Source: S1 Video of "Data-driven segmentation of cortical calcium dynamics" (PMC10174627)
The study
The authors film calcium activity through the intact skull of awake, head-fixed mice (postnatal day 21-22) that can move on a rotating disk. They use independent component analysis (ICA) to split each video into components, classify these as neural or artifact (for example blood vessels, movement, optical distortions), and rebuild movies from chosen components.

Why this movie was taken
It illustrates the filtering step on one recording. Neurons express the calcium sensor GCaMP6s (Snap25 promoter; brighter when calcium rises). Three panels show the same masked field of cortical hemispheres and olfactory bulbs: original video (left), movie rebuilt from artifact components (centre), movie rebuilt from neural components (right). A global mean, high-pass filtered at 0.5 Hz, is added back to the centre and right panels. Colour gives the fluorescence change, ΔF/F, from -0.15 (purple) to 0.35 (red). Real-time excerpt of 1 min; recordings analysed at 10 frames per second, originally about 6.9 µm per pixel. No clock or scale bar.

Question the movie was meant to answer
What spatial patterns and changes over time appear in the original video, and how are they divided between the two rebuilt movies?

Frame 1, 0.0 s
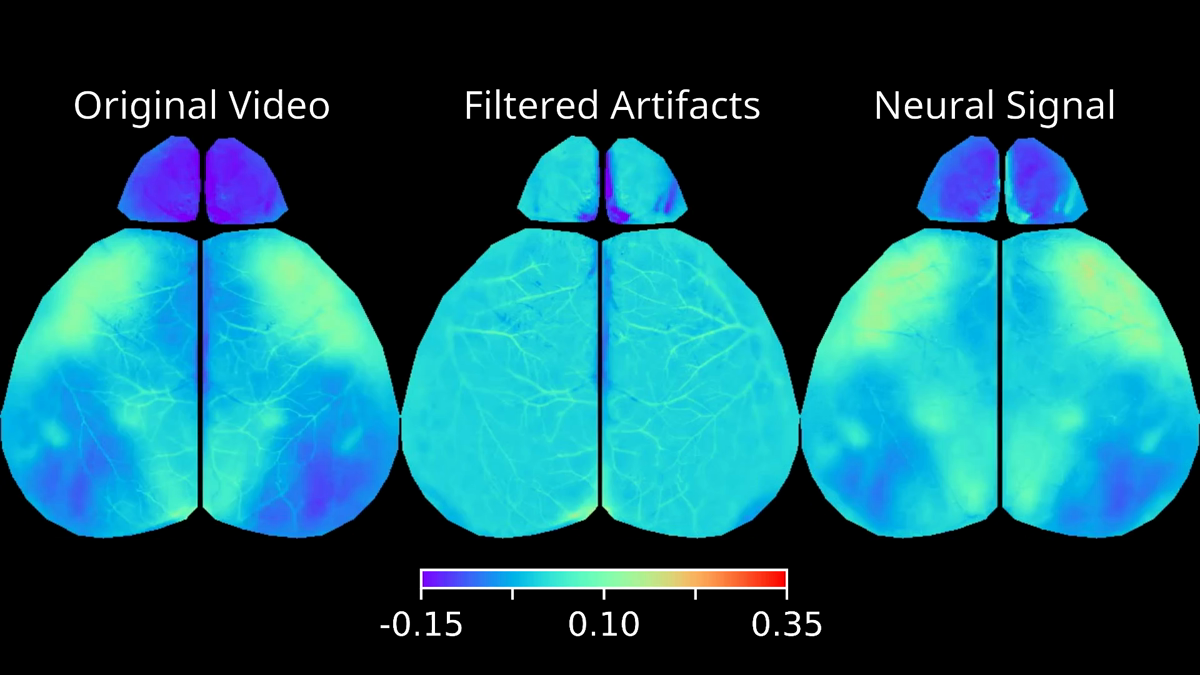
The dorsal cortex of an awake young mouse is filmed through intact skull, with the olfactory bulbs in front of the two hemispheres. Neurons fire, calcium enters through voltage-gated channels, and GCaMP6s brightens; because the sensor decays over roughly a second, each patch reports the recent summed activity of many cell bodies and neurites rather than single spikes. Areas linked across the corpus callosum and by shared inputs often rise together. Blood complicates the reading: haemoglobin absorbs light, so changes in vessel calibre or oxygenation, like movement, alter fluorescence without any neuronal calcium change. The ICA separation tests whether these sources can be pulled apart.

At this moment activity is regionally uneven but nearly mirror-symmetric. Anterolateral cortex, probably frontal motor and neighbouring orofacial sensory areas, is above baseline on both sides, while posterolateral cortex, probably including visual areas, and the bulbs are below it. A weaker paired elevation lies along the posterior midline, probably retrosplenial and adjoining cortex, and a small lateral patch appears in each hemisphere. The neural rebuild keeps these broad domains. The artifact rebuild is mostly flat but carries the branching vessels, the midline edge, probably over the sagittal sinus, and parts of the bulb margins. Faint vessel traces in the neural rebuild suggest incomplete separation.

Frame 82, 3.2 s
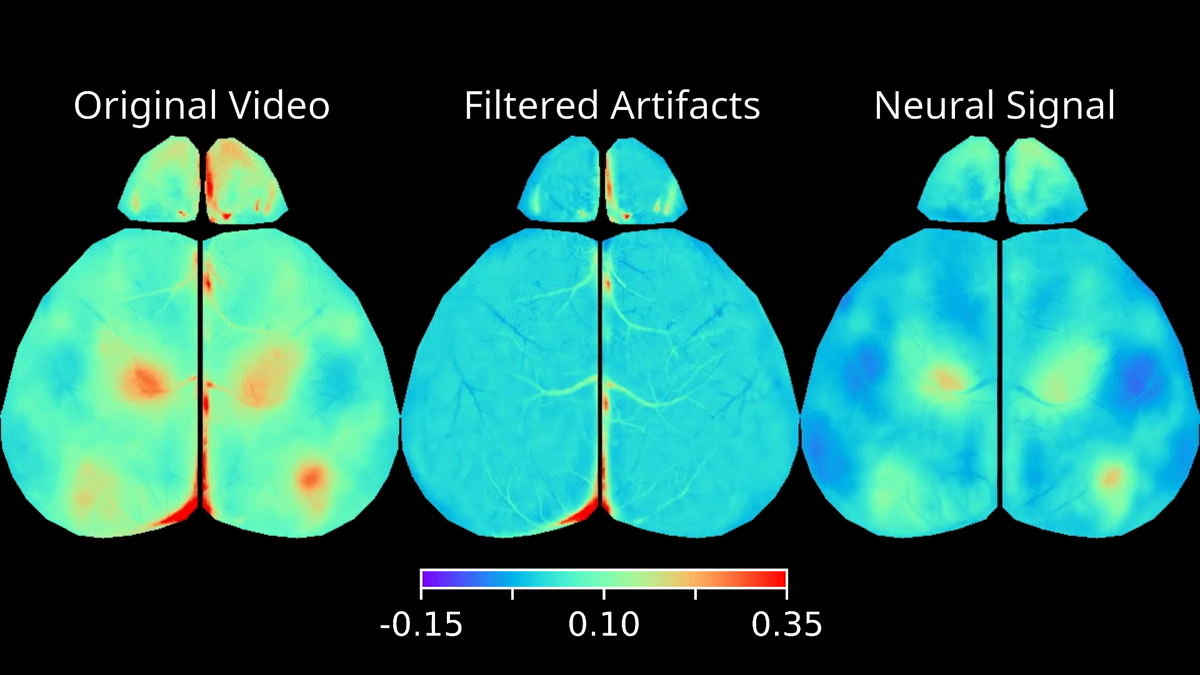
Cortical activity shifts from broad regional domains to small, paired foci. The anterolateral elevation fades within about 0.6 s, when most of the cortex is low. Medial and posterior cortex then rises together on both sides by 1.1 s and stays raised for about a second. By 2.7 s activity has concentrated in a centromedial patch in each hemisphere, probably limb or trunk sensorimotor cortex, and a posterior patch, probably visual. All four have strengthened by 3.2 s, unequally between sides. Callosal coupling or shared thalamic and neuromodulatory input could synchronise the pairs; a change in movement or arousal may have driven the switch, but behaviour is not shown.

The neural rebuild retains these foci. The artifact rebuild takes the sharp rise along the midline and posterior margin, probably venous sinus blood or movement. A crossing vessel, bright there, is dark in the neural rebuild, so separation remains imperfect. The original's general brightening is weaker in the neural rebuild because slow global signal was filtered out, so its lateral lows need not mean neuronal silence.

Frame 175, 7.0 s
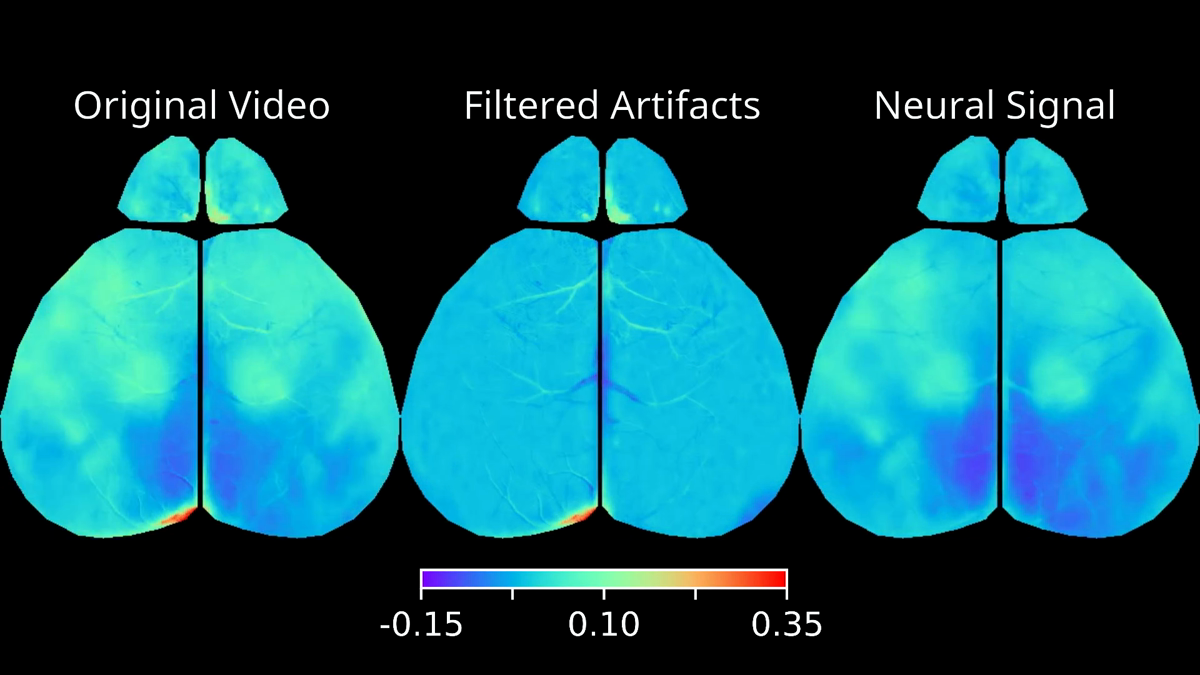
Cortical activity stays in the four paired foci for about three seconds, then collapses. After a brief partial dip near 4.0 s the original brightens broadly to a peak at about 4.7–4.9 s. Dominance of the probable visual pair passes from one hemisphere to the other near 4.1 s, so callosally linked areas are not locked in strength. The bulbs are raised with this surge, then flare to about 0.2 on both sides at 6.4 s while cortex is already declining, so bulb and cortex can be driven separately; odour, sniffing or bulb movement could do this. Between 6.3 and 7.0 s the foci fade: the posterior pair is largely lost, the centromedial pair persists weakly, and posteromedial cortex, probably retrosplenial, falls below baseline on both sides. Frontal and lateral cortex is now relatively higher. Synchronous loss of firing, perhaps with a change in arousal or movement, could explain this, but added haemoglobin absorption could deepen the dip.

The posteromedial low appears in both the original and neural rebuild, so filtering did not create it. The artifact rebuild takes the midline surge at 4.5–5.1 s. Its crossing vessel is now dark, with a faint bright counterpart in the neural rebuild, suggesting vascular signal is still shared between components.

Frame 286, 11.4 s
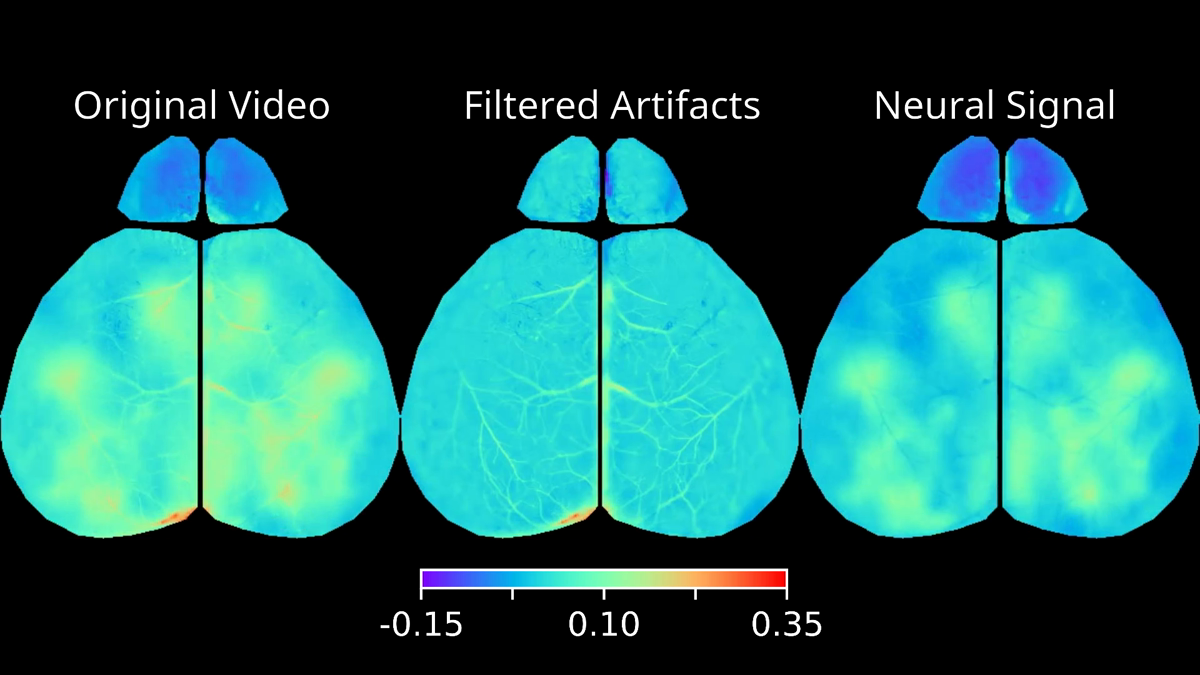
Cortex passes through roughly three quiet seconds, then is recruited again in a new pattern. From 7.6 to 10.4 s the original is low almost everywhere, deepest in the probable visual areas; the neural rebuild dips less because the slow global component was filtered out. The quiet is not complete: a far-lateral focus, perhaps auditory, stays raised in one hemisphere from about 8.2 to 9.2 s, and weak paired lateral patches appear at 9.2 s and fade. By 10.7 s medial cortex, probably retrosplenial and adjoining sensorimotor areas, has risen sharply on both sides, while frontolateral and far posterior cortex stay low. Within another 0.7 s this band gives way to paired frontomedial (probably secondary motor), lateral (probably somatosensory) and posterior (probably visual) foci. Arousal or movement onset could drive this sequence. The bulbs stay low, so the surge is not brain-wide.

The artifact rebuild takes a fine vessel tree, visible from 9.2 s. Because the vessels brighten before the surge, they are not simply a blood-flow response to it; movement or earlier vascular change is possible. The crossing vessel is again inverted in the neural rebuild at 10.7 s.

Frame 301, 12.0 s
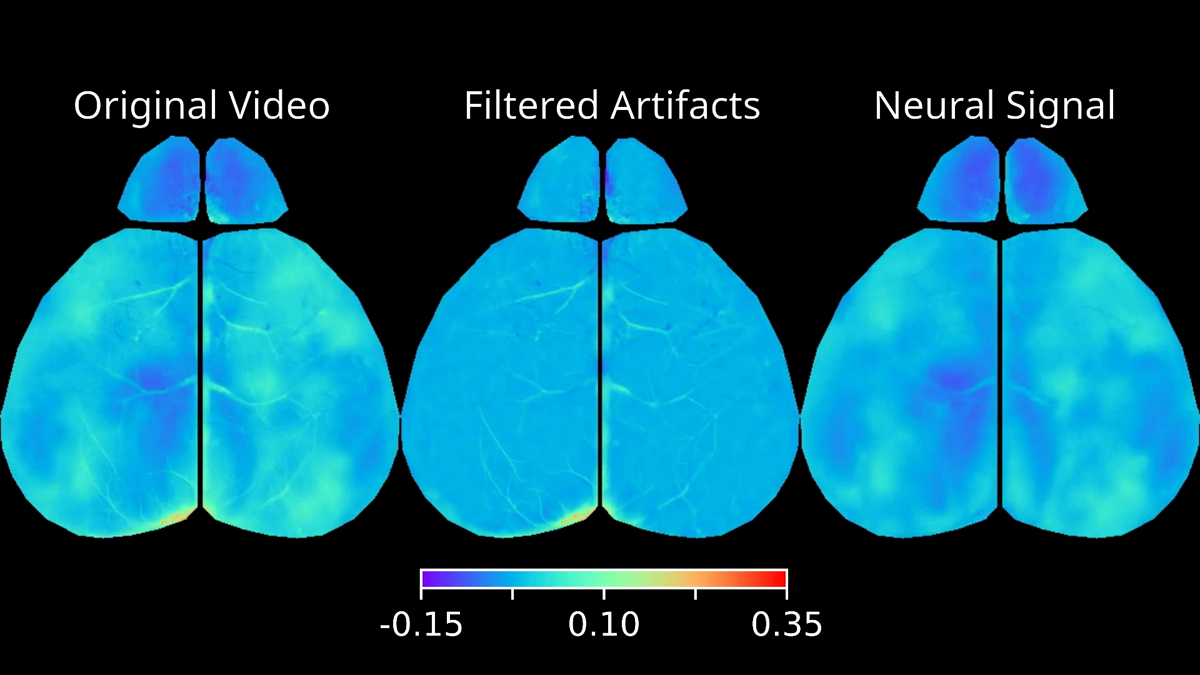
Cortical recruitment ends, with medial areas falling first. The frontomedial and lateral foci peak at about 11.5 s. Between 11.6 and 11.8 s the centromedial cortex, probably limb or trunk sensorimotor, drops while lateral and posterolateral cortex stays raised. By 12.0 s most foci have faded, and the low reaches back into probable retrosplenial cortex, much deeper in one hemisphere than the other. Firing has probably fallen and calcium is being cleared; local inhibition or loss of thalamic drive could explain the sequence. The asymmetry again shows that callosal coupling does not force equal activity, though a one-sided rise in blood volume could deepen the dip.

The neural rebuild keeps this low and the artifact rebuild does not, so ICA treats it as neural. The artifact background darkens evenly because the fast global mean was added back, not because of local vascular change. Its vessels fade, and the crossing vessel is now faintly bright in both rebuilds, so its inversion is not constant.

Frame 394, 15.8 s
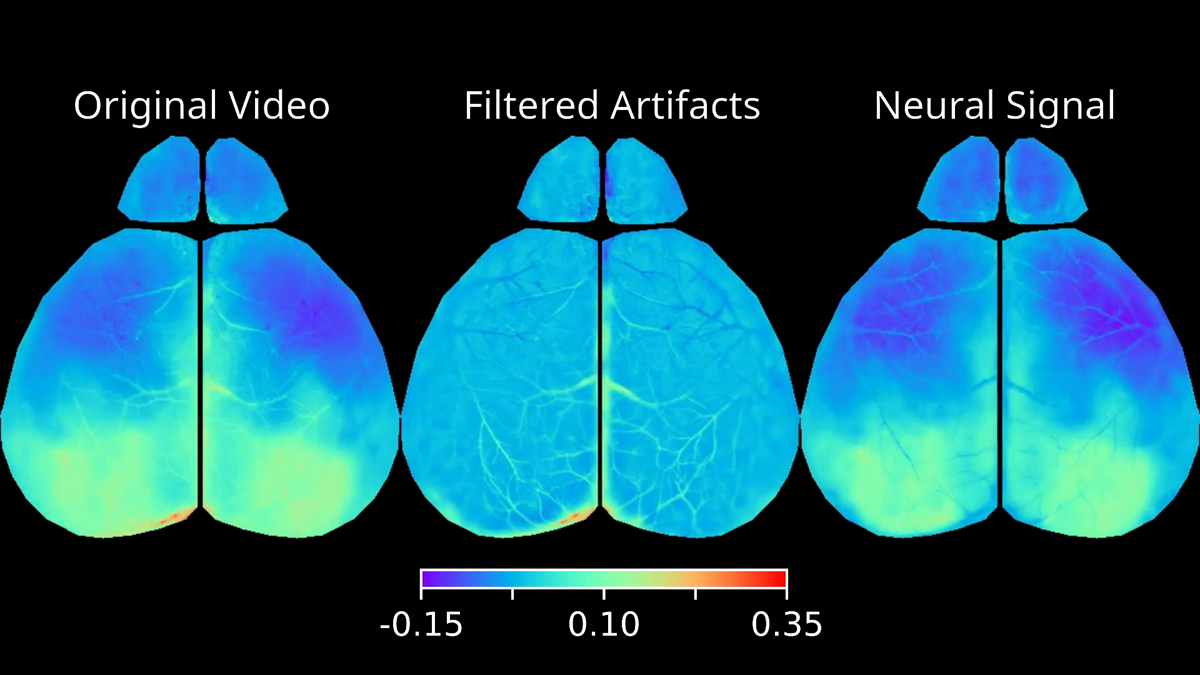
Cortical activity reverses from front-weighted to back-weighted in an abrupt posterior flare. After the last lull, frontolateral cortex rises on both sides by 12.7 s around a low centromedial zone, with small paired foci just behind it. Activity then becomes lopsided and patchy. By 14.5–15.1 s the probable visual areas are well below baseline, more deeply in one hemisphere, and medial cortex rises first, by 15.2 s. Within the next 0.15 s visual and probable retrosplenial cortex jump together to about 0.15–0.2, with a focus near 0.28 in the hemisphere that had been less low. By 15.8 s this flare is already falling: the visual areas are back to about 0.10 and more nearly equal, while frontolateral cortex has sunk strongly on both sides. So fast a bilateral rise suits synchronised firing better than blood flow, which usually responds more slowly; shared thalamic or arousal input could drive it, though blood may deepen the frontal low.

The neural rebuild keeps this opposition. Its vessels look bright within the frontal low and dark within the posterior high, with the reverse in the artifact rebuild. In the original the vessels follow the cortex beside them almost one for one, and steady absorption by a vessel would cancel in ΔF/F, so ICA has probably divided one vessel-shaped signal between the rebuilds. The artifact vessel tree therefore need not report only blood or movement.

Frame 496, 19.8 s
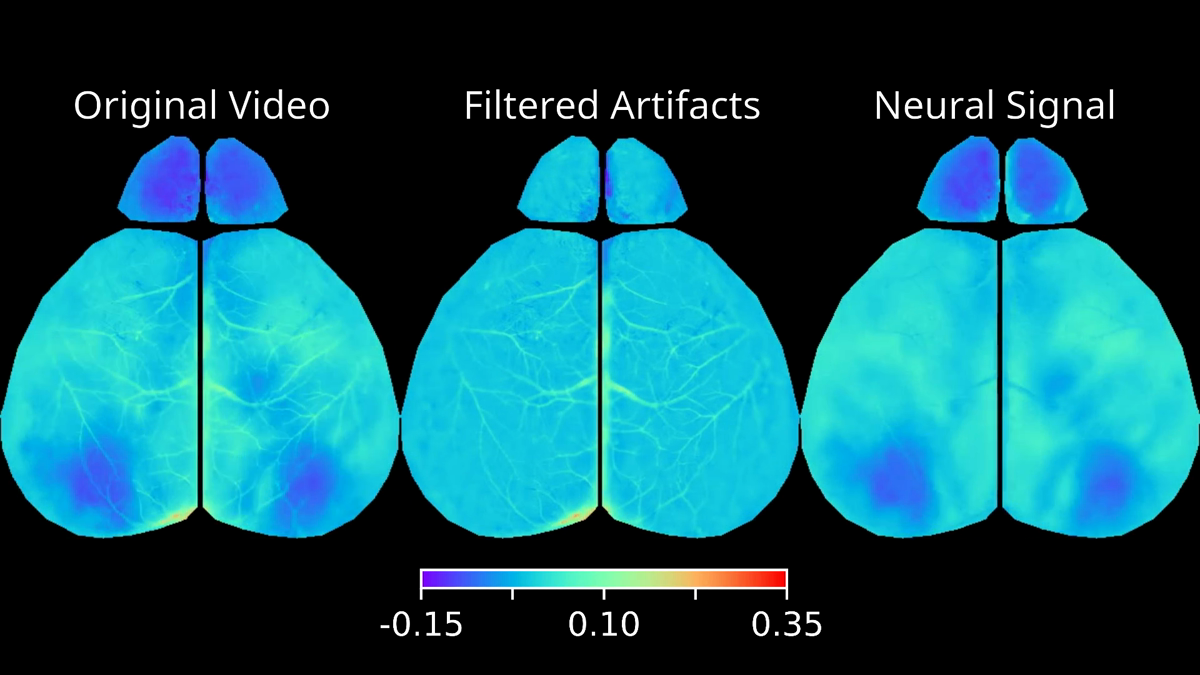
Posterior cortex loses its activity in stages, leaving the probable visual areas low on both sides. The visual high first breaks up at 16.4 s into an uneven posterolateral rise around paired centromedial lows, then into smaller posterior foci at 17.1 s, just after medial cortex rises. Probable retrosplenial cortex then drops within about a second, from near 0.09 at 16.9 s to near -0.15 on both sides at 17.9 s. It recovers by 18.2 s and plunges again, to about -0.12, at 18.7–18.8 s, this time together with visual cortex. Retrosplenial cortex is back near baseline by 19.1 s beside paired lateral, probably somatosensory, foci, while visual cortex stays low. By 19.8 s most other cortex has risen modestly. The repeated dip suggests that drive to medial cortex is interrupted twice; changing thalamic or arousal input could do this, and calcium clearance after firing stops probably sets the speed of the falls.

The neural rebuild keeps the lows, though weaker during the global dip. The artifact rebuild takes the sinus peak near 17 s and a bright vessel tree from 19.2 s. That tree is just as bright in the original and extends toward the visual lows, so it is a real vessel signal rather than a product of the separation; blood or movement probably contributes.

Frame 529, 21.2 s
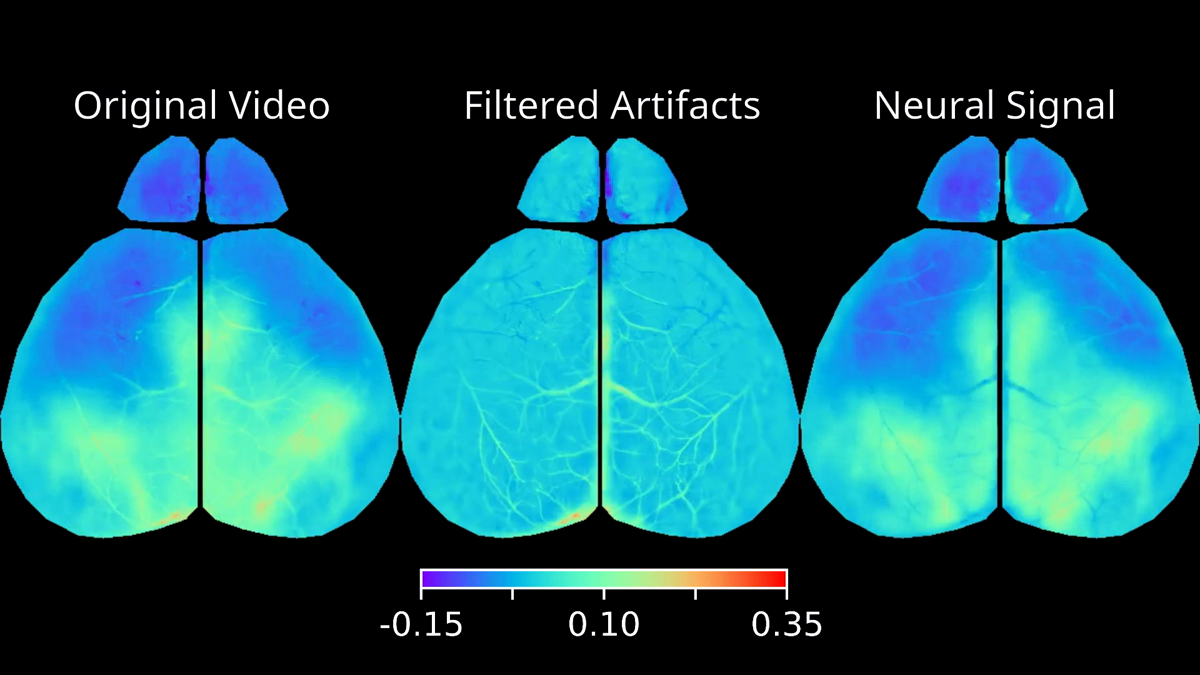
Cortical activity flares in a central band, then is recruited in a wider medial and posterior pattern. At 20.0 s central cortex, probably somatosensory with parietal association areas, rises on both sides, to about 0.2 at its strongest focus and about half that in the other hemisphere, just in front of the probable visual areas, which stay low. Opposed neighbours suggest different thalamic drive or inhibition, not one shared input. The band spreads laterally by 20.2 s and mostly fades by 20.4 s. Measured toward the lowest level cortex has reached, its strongest focus halves in roughly 0.6 s, so a brief burst of firing followed by calcium clearance could account for it.

The visual lows then shrink, earlier in one hemisphere. After a brief global dip at 20.9 s, frontomedial cortex, probable retrosplenial cortex and oblique posterior bands, probably including higher visual areas, rise together by 21.2 s while frontolateral cortex falls.

The neural rebuild keeps these patterns. Its vessels again look bright in the frontal low and dark in the posterior high. The posterior tree is about twice as bright in the artifact rebuild as in the original, and correspondingly dark in the neural rebuild, so the artifact components probably take more vessel signal than is there.

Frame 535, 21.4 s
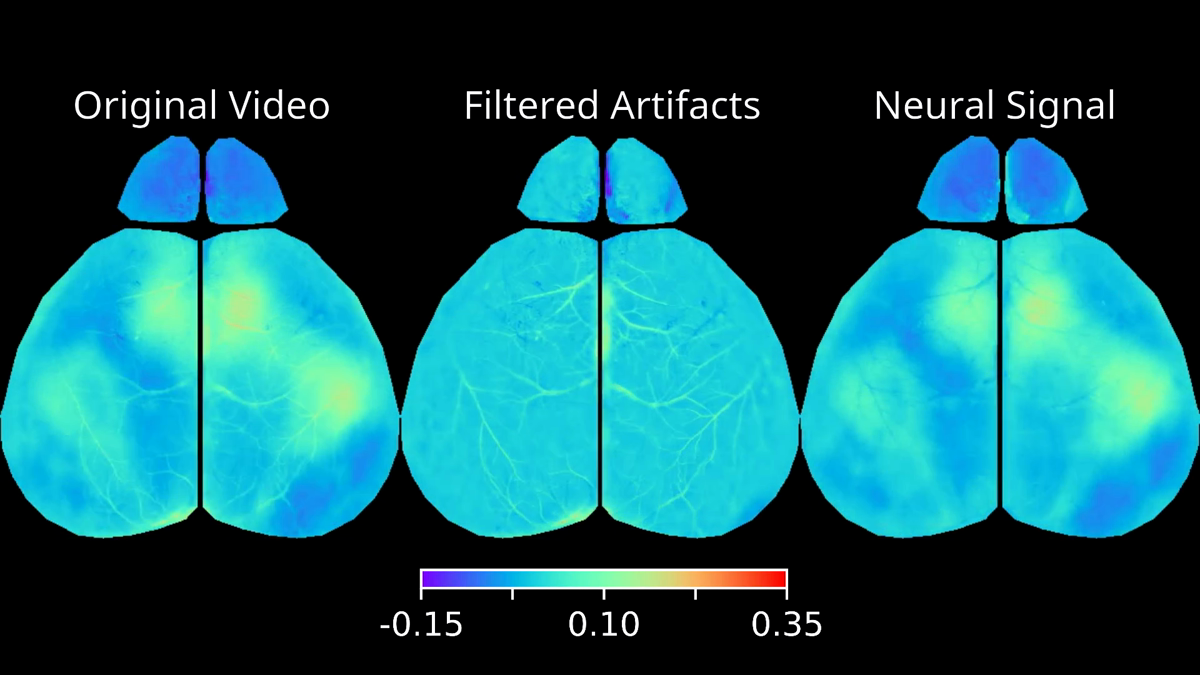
Cortical activity switches from a medial and posterior pattern to paired frontomedial foci, probably secondary motor cortex, and lateral foci, probably somatosensory. The earlier pattern strengthens slightly first; then, by 21.4 s, probable retrosplenial and higher visual cortex falls on both sides while frontolateral cortex recovers from its low. The lateral focus is much stronger in one hemisphere, where posterolateral cortex also falls below baseline, so recruitment is shared but unequal. Callosal and corticocortical links between motor and sensory areas could support this combination, perhaps during movement or whisking, though behaviour is not shown. Retrosplenial cortex loses about 0.10 within 0.12 s, faster than the slow clearance expected of GCaMP6s, so reduced firing alone is a doubtful explanation and an optical contribution is likely.

The neural rebuild keeps the foci. Its frontal vessels, bright in the earlier low, now look dark across the frontomedial high, while artifact counterparts brighten and medial posterior branches fade. The same frontal vessels hardly change relative to their neighbours in the original, so the switch in sign reflects how ICA divides them rather than a change in the vessels.

